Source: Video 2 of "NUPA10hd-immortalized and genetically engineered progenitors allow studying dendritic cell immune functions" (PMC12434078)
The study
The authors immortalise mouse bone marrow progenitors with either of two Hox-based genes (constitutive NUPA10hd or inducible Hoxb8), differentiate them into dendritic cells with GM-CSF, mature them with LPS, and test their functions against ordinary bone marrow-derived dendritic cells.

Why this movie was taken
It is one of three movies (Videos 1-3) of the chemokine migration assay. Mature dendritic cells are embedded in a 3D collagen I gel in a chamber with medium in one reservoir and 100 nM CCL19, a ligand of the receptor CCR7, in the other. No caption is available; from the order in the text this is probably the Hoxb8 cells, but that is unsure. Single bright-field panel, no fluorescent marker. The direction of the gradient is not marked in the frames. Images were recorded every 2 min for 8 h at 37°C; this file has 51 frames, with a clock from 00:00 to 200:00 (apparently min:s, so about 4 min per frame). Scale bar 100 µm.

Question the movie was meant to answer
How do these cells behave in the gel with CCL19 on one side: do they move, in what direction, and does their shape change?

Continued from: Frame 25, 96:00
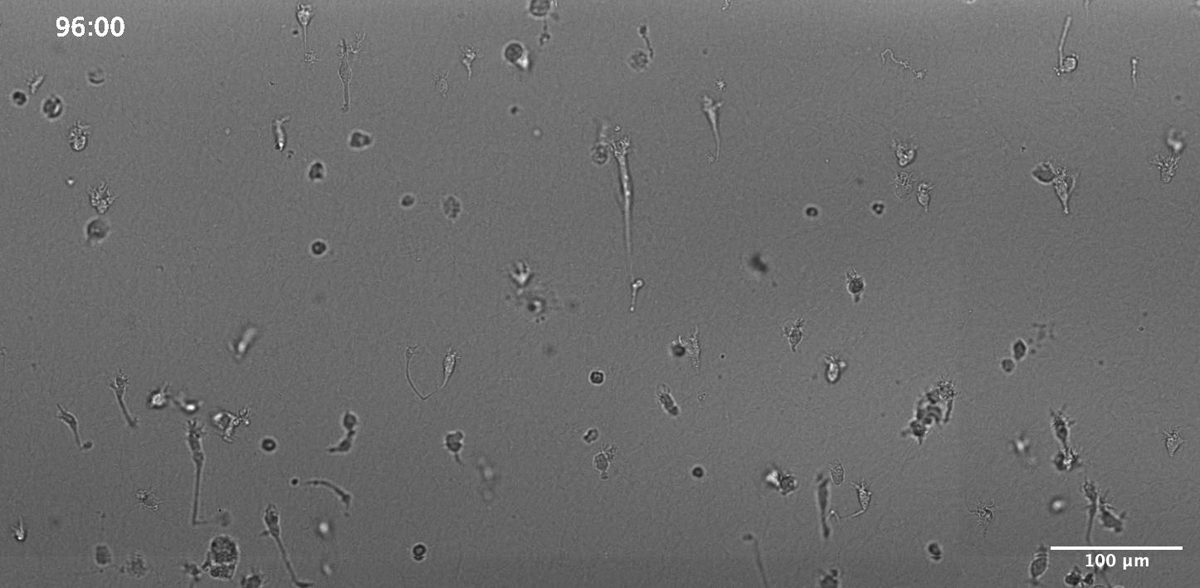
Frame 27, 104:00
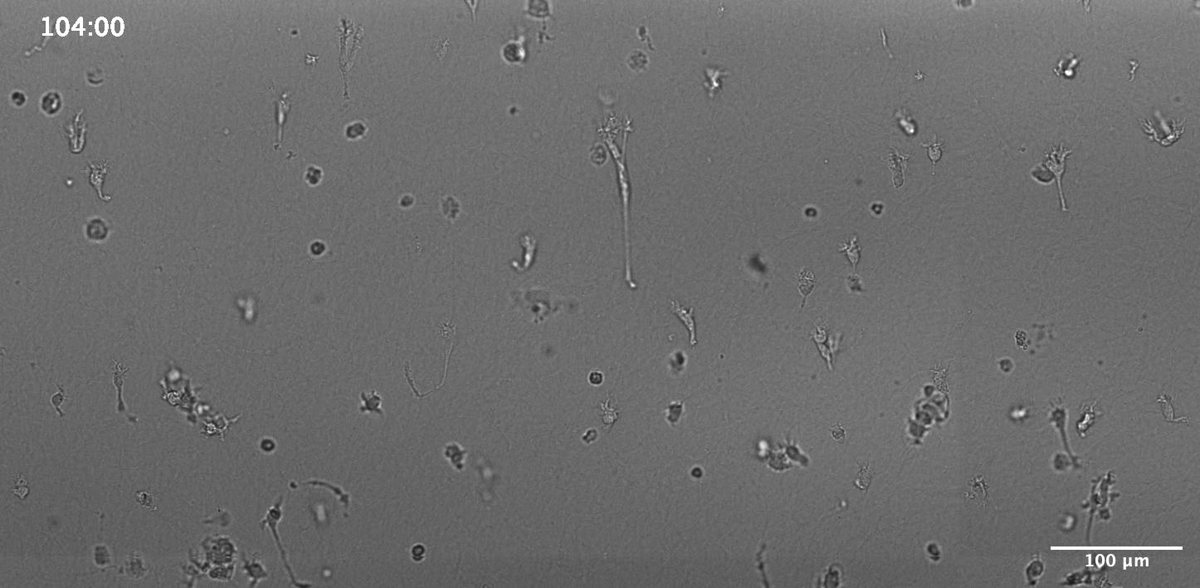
The dendritic cells keep advancing toward the shared side, and many do so by pulling spiky leading cells away from rounder partners. Near the right-hand clump, the spiky cell that had crawled over a small stationary cell emerges on its far side, its thin tail still pointing back to that dark body, so the contact was passed rather than kept. Another spiky cell likewise leaves a dark round cell.

Contraction again works in bursts. At lower left, a stretched cell loses a tail of about 60 µm within 4 min while its front stays near two neighbours, so release brings them into a cluster rather than carrying it far. A dark thick cell shortens and moves about 43 µm obliquely (5.4 µm/min) until it meets another group. Contacts may thus trap some cells despite a persistent cue, while others pass.

The central cell finally draws its rear forward about 18 µm in the last 4 min, yet its front forks again. The clump's spiky cell gains only about 10 µm.

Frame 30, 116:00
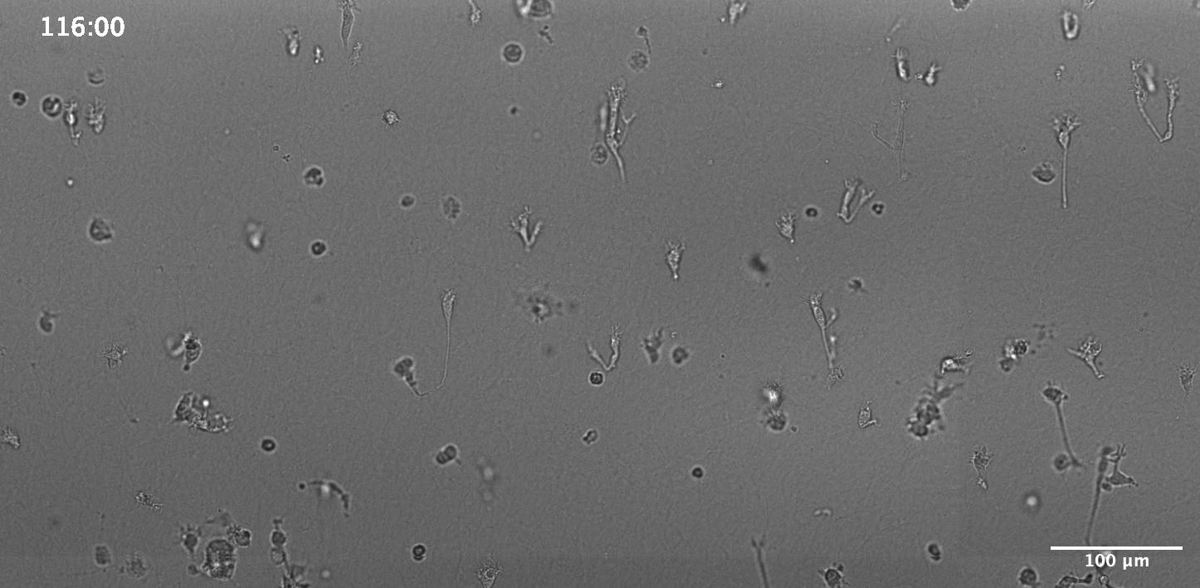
The dendritic cells keep crawling toward the shared side, and the long-anchored central cell finally releases its stretch. Its rear moves forward nearly 80 µm, about 45 µm of it in the first 4 min, while its front gains about 25 µm, again fitting myosin-driven shortening after detachment. A second, out-of-focus process now lies alongside, beside the stationary round cell, so a neighbouring cell at another depth probably overlaps there.

Release does not guarantee progress: at lower left, a stretched cell loses its tail as its front falls back slightly, leaving rounded bodies.

Near the right-hand clump, the spiky cell pulls free with its tail trailing, then turns sideways and stalls, so losing contact is not enough for directed movement. Three short cells nearby cover 40-45 µm (about 3.6 µm/min); one catches up with the fixed rear of a stretching cell.

New V shapes appear: one between two round cells, and another at upper right with both arms lengthening about 35 µm from a fixed vertex, probably fronts taking different paths through the collagen.

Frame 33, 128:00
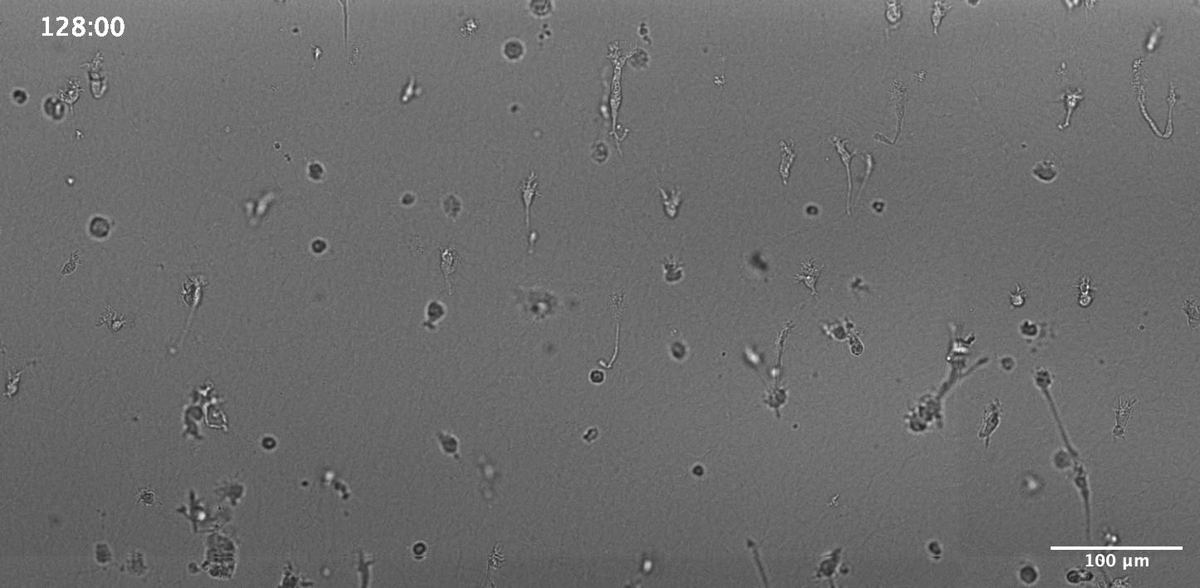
The dendritic cells keep crawling toward the shared side, and a spiky cell below the right-hand clump shows a full stretch-and-release cycle. Its front advances about 34 µm at a nearly steady 2.8 µm/min while its tail tip stays fixed for 8 min, then jumps about 30 µm in the last 4 min. Continuous actin-driven protrusion with intermittent, probably myosin-driven rear release would explain this. A long-tailed cell near the right end likewise draws in about 40 µm within one 4-min step.

The V between the round cells lengthens both arms together, one by nearly 30 µm and the other by about 25 µm, from a fixed vertex. Neither arm gives way, as expected if two cells share a tail contact, although one cell with two fronts remains possible. The large upper-right V keeps both arms and gains nothing, so unresolved competition may cost progress there.

Contacts still matter: a small cell travels roughly 22-24 µm per 4 min until it meets a dark cell, then slows to about 8 µm. The sideways-stalled spiky cell turns back toward the shared side, while the clump extends a long forked process beneath it without dispersing.

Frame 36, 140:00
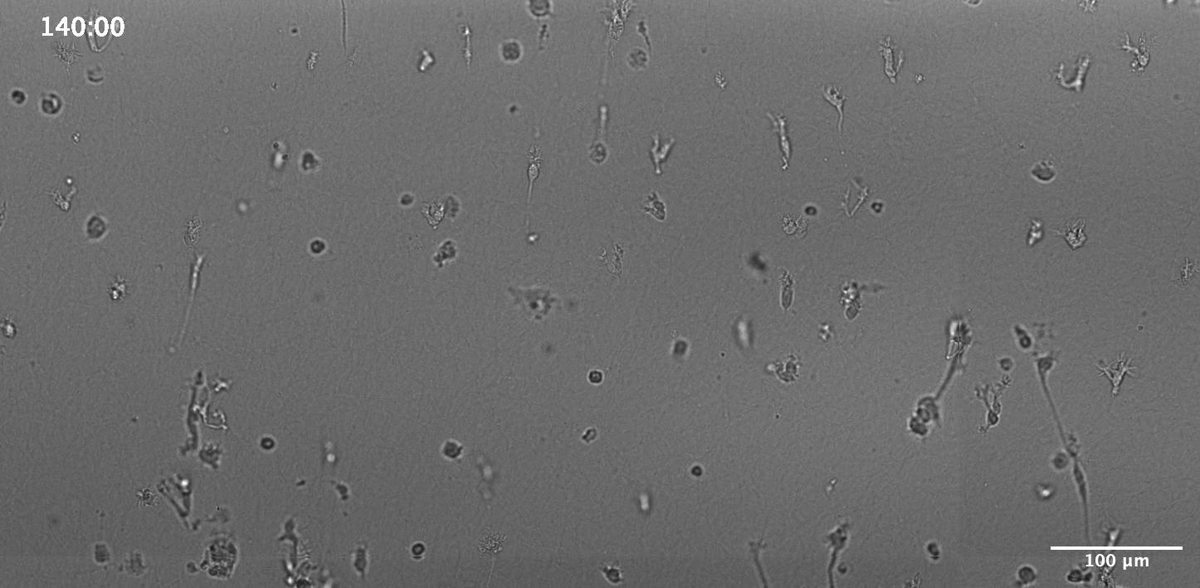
The dendritic cells keep crawling toward the shared side, and the two V shapes resolve differently. The large upper-right V loses its shorter arm within 4 min, then its former vertex is drawn forward about 50 µm over 8 min while the surviving front gains about 20 µm. This favours one cell, and its stall ending with the competition supports the idea that dividing protrusion costs progress. The V between the round cells instead comes apart: its long arm crawls away as a cell that draws in about 60 µm of tail in the last 4 min, and the other arm stays behind and forks, so it was probably two cells, or one that tore.

Rear release remains abrupt. A central cell keeps its tail beside a round cell for 8 min, then draws it in by nearly 70 µm, probably through myosin II contraction. An upper central cell brings its rear forward about 80 µm, roughly 40 µm of it in the first 4 min, leaving an out-of-focus strand beside the round cell that appears to belong to a neighbour. Left of the clump, a cell pulls off its spiky partner, which itself follows about 20 µm.

Fronts soon fork again in several cells; beside the right-hand clump, one extends two arms while its body stays put. The clump drops one branch and thins its process without escaping.

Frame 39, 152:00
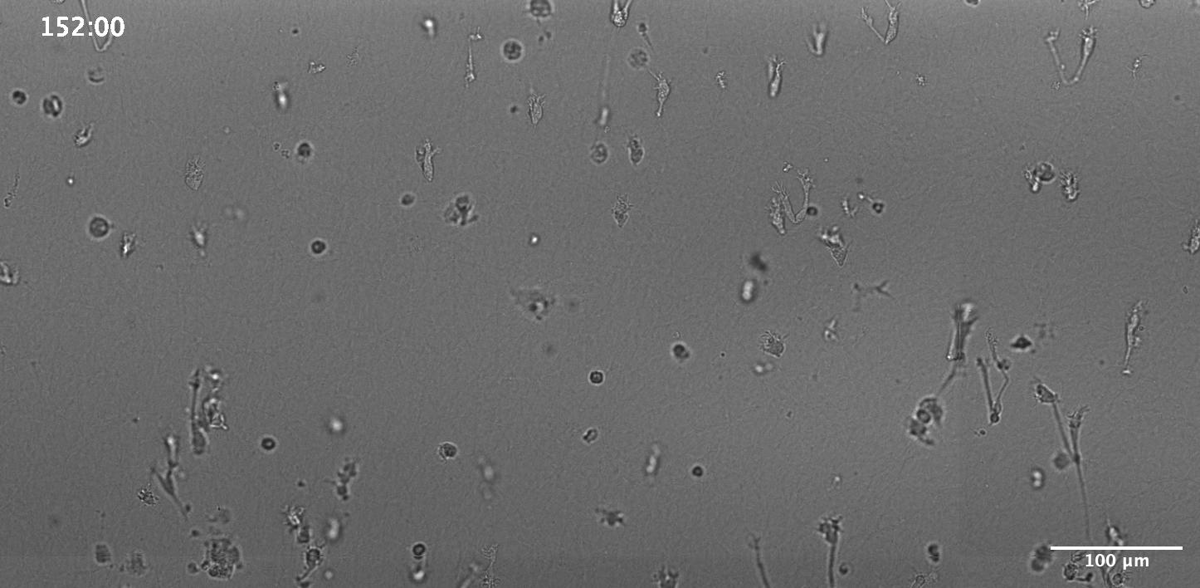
The dendritic cells keep crawling toward the shared side while their fronts repeatedly divide and compete. Beside the right-hand clump, the two-armed cell lengthens both arms from a fixed dense body, to roughly 45 and 65 µm. The longer, thinner arm gains about 3 µm/min and bends around a small round cell that has not moved, so an obstacle or a contact may set its path; this may be one cell without a winning front or two joined cells. A spiky cell farther right also becomes a V, but one arm is gone within 4 min, leaving a spindle whose front has advanced about 40 µm. The large upper-right cell moves out of the field, and a neighbour nearby opens into a U with two lengthening arms.

Left of the clump, a cell crawls over a small stationary cell that had already put out thin side processes, and moves on about 40 µm, leaving it as a thin branched shape. At left, a tail held for 8 min shortens by about 70 µm in the last 4 min, again fitting myosin-driven release. The clump's process now overlaps a V-shaped cell ahead of it, so its tip cannot be read, but the clump's rear cells remain held.

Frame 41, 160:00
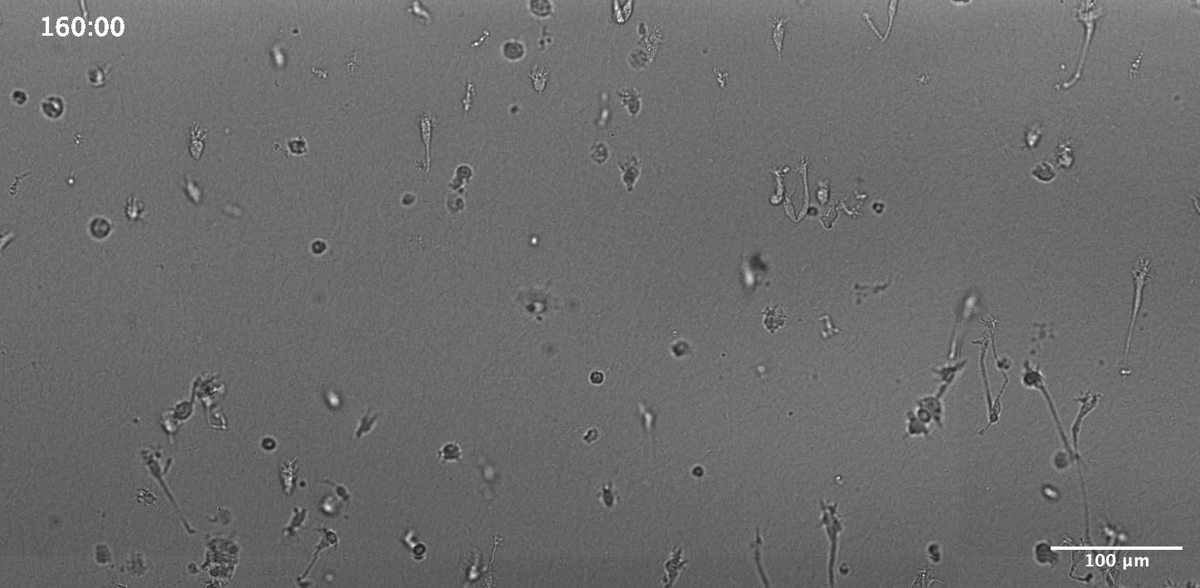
The dendritic cells keep crawling toward the shared side, and much of this interval's progress comes from short spiky cells rather than stretched ones. At upper right, two leave a stationary round partner, gaining about 20-35 µm; one left of centre and one near midfield each cover about 35-40 µm (4-5 µm/min).

Front competition has mixed outcomes. The U-shaped cell at upper right withdraws its left arm, mostly within 4 min, and becomes a single front with a hooked tail. Beside the right-hand clump, the two-armed cell stays undecided: its shorter, thicker arm gains about 15 µm and spreads a ruffled tip, the longer only about 9 µm, while the dense body stays fixed.

The clump's process shortens by roughly 20 µm in the last 4 min and separates from the overlapping, out-of-focus cell ahead of it, so the clump's own reach is shorter than the combined shape suggested. The right-hand spindle advances its front about 30 µm while its tapering tail still ends at a fixed bright knob, so it is stretching from an anchored rear.

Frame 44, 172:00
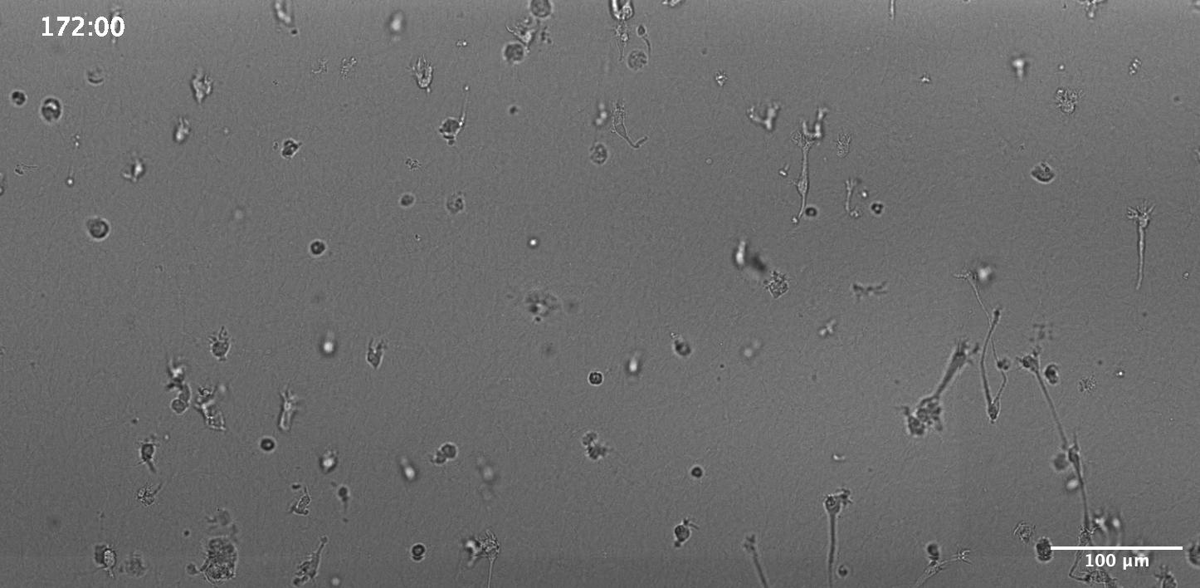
The dendritic cells keep crawling toward the shared side, and two stretches end in opposite ways. The right-hand spindle's front gains about 40 µm (3.5 µm/min), while its rear stays on its knob for 8 min and then jumps roughly 60 µm in the last 4 min, leaving the knob in place, probably a pinched-off uropod tip or the anchor itself. Just below the right-hand clump's level, a long cell instead loses its extension: its body recoils nearly 50 µm in those 4 min while its tail remains, but a small spiky patch stays where the front had been. The thin arm therefore probably snapped, shedding part of its front, though a hidden second cell is possible. In other work, dendritic cells in complex spaces rupture when retraction of competing protrusions is poorly coordinated [PMC7265309]. Contraction, probably by myosin II, thus pulls toward whichever attachment holds.

The two-armed cell stretches further from its fixed dense body, the longer arm gaining about 40 µm as a very thin strand and the shorter about 25 µm. The shorter arm's tip then shrinks to a knob while the longer keeps a spread tip, perhaps the start of one front winning.

The clump re-extends its process about 15 µm without dispersing. At left, a short spiky cell covers about 50 µm (4 µm/min).

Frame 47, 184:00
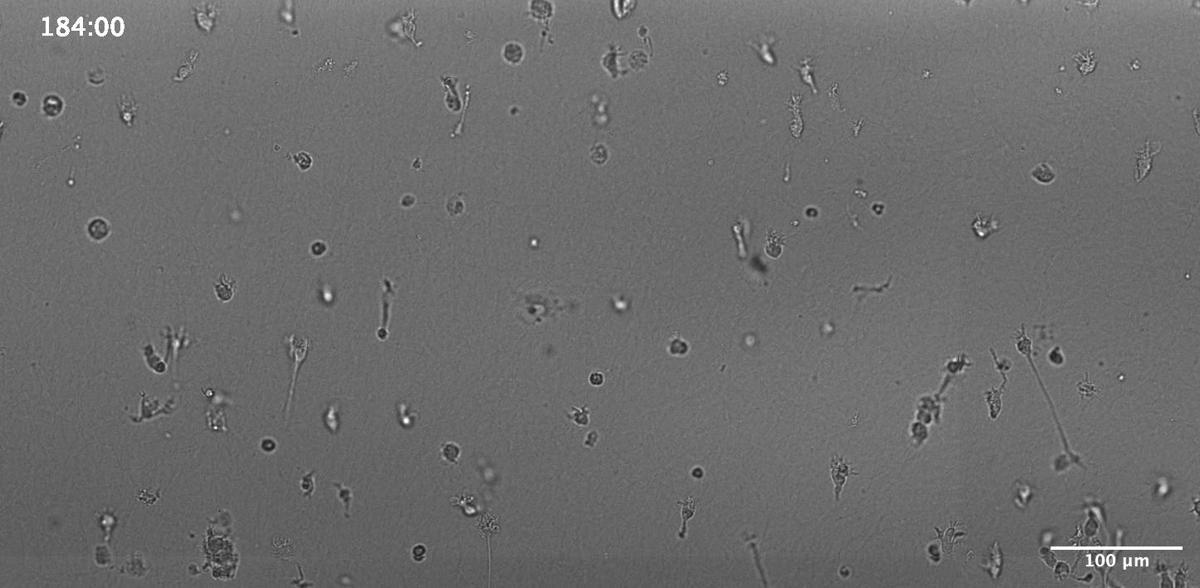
The dendritic cells keep crawling toward the shared side, and the undecided two-armed cell beside the right-hand clump gives up its shorter, thicker arm. Its knobbed tip slides back about 20 µm in each of two 4-min steps, and by the end the arm is gone. The longer arm also fails in part: its far strand breaks away and disappears within 8 min, leaving a short process beside the small round cell it had bent around and a compact spiky body at the old base. The spread tip did mark the arm that lasted, but neither arm carried the body forward. In other work, microtubule loss in side protrusions triggers local RhoA and myosin retraction in dendritic cells [PMC7265309], a possible mechanism here.

The recoiled long cell draws back further into the group near the scale bar, while the spiky patch it left stays put and keeps changing shape.

Elsewhere, a spindle near the right end and a tailed cell near the lower edge each draw their rears forward about 45 µm or more, becoming short, spiky crawlers. The reverse phase appears at left: two compact cells advance their fronts about 40-45 µm (3.5 µm/min), ending with their rears held, one on a round knob. A third spreads into sideways arms and stalls.

The clump narrows into a dumbbell but still does not disperse.

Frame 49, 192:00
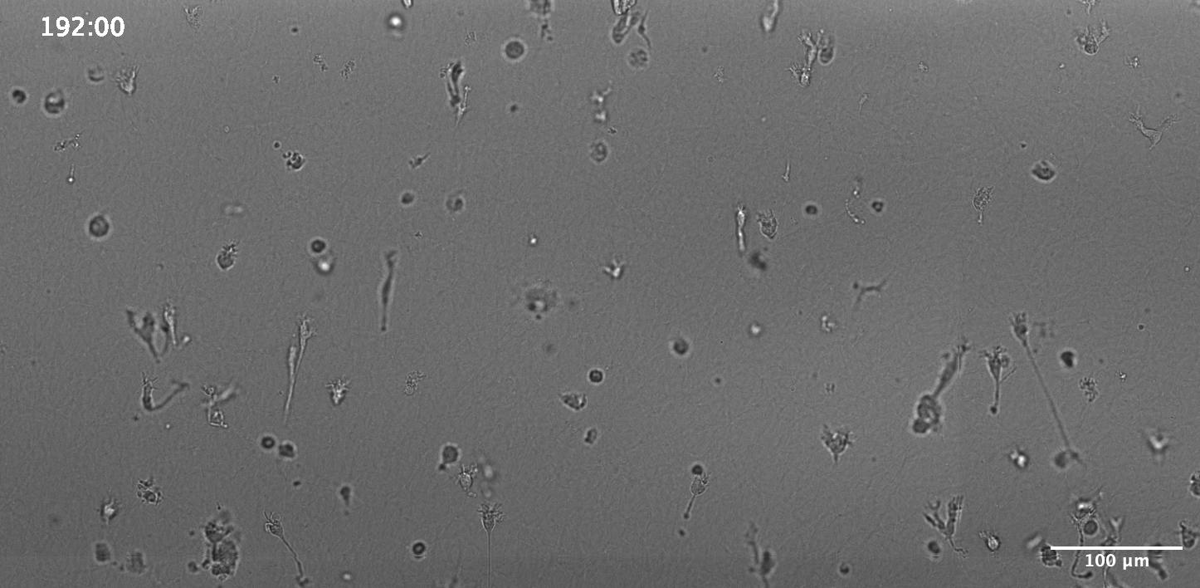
The dendritic cells keep crawling toward the shared side, and beside the right-hand clump a cell body catches up with its own front. Its thin forward process hardly lengthens, but the body moves roughly 30 µm into that region, spreads a broad fan and leaves a tail ending in a nearly fixed knob, while a brief side arm shrinks. Moving the nucleus-containing bulk is therefore probably a separate step from protrusion. Something similar starts in the clump, where a swollen body now fills the process; it remains joined to two rounded cells behind. The neighbouring long-tailed cell advances only about 10 µm from its anchor.

At left, a spindle stretches about 25 µm from its fixed rear, and near the lower edge another front gains about 40 µm (5 µm/min). Three initially out-of-focus cells advance 20-27 µm and appear spiky as they sharpen, suggesting that cells at other depths follow the same cue. Contacts still interrupt travel: one spiky cell apparently rounds up beside a stationary round cell.

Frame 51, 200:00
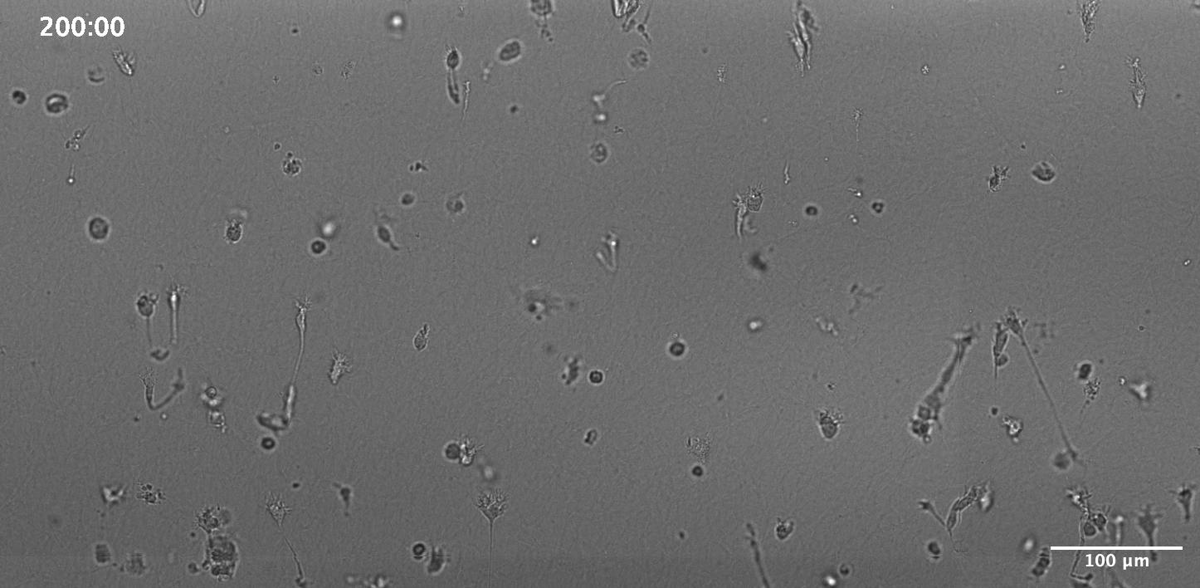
The dendritic cells end the recording still crawling toward the shared side, by the same stretch, release and front selection. The left-of-centre spindle holds its rear for 4 min, then brings it forward about 60 µm in the last 4 min (roughly 16 µm/min), while its front gains about 25 µm. At upper right, a three-armed cell becomes a single spindle within 4 min and its front gains about 40 µm.

Beside the right-hand clump, the fan-shaped cell breaks from its knob, which stays put as the tail tip draws about 25 µm away. The knob may be a pinched-off uropod or separate debris. The cell advances about 20 µm to its long-tailed neighbour, still anchored. The clump thickens and lengthens its process without dispersing, whereas a spiky cell passes a stationary round one.

Over 200 min, motile cells kept a common direction while changing shape repeatedly. This fits CCR7-guided chemotaxis, but proving it needs the marked gradient and a no-CCL19 control.

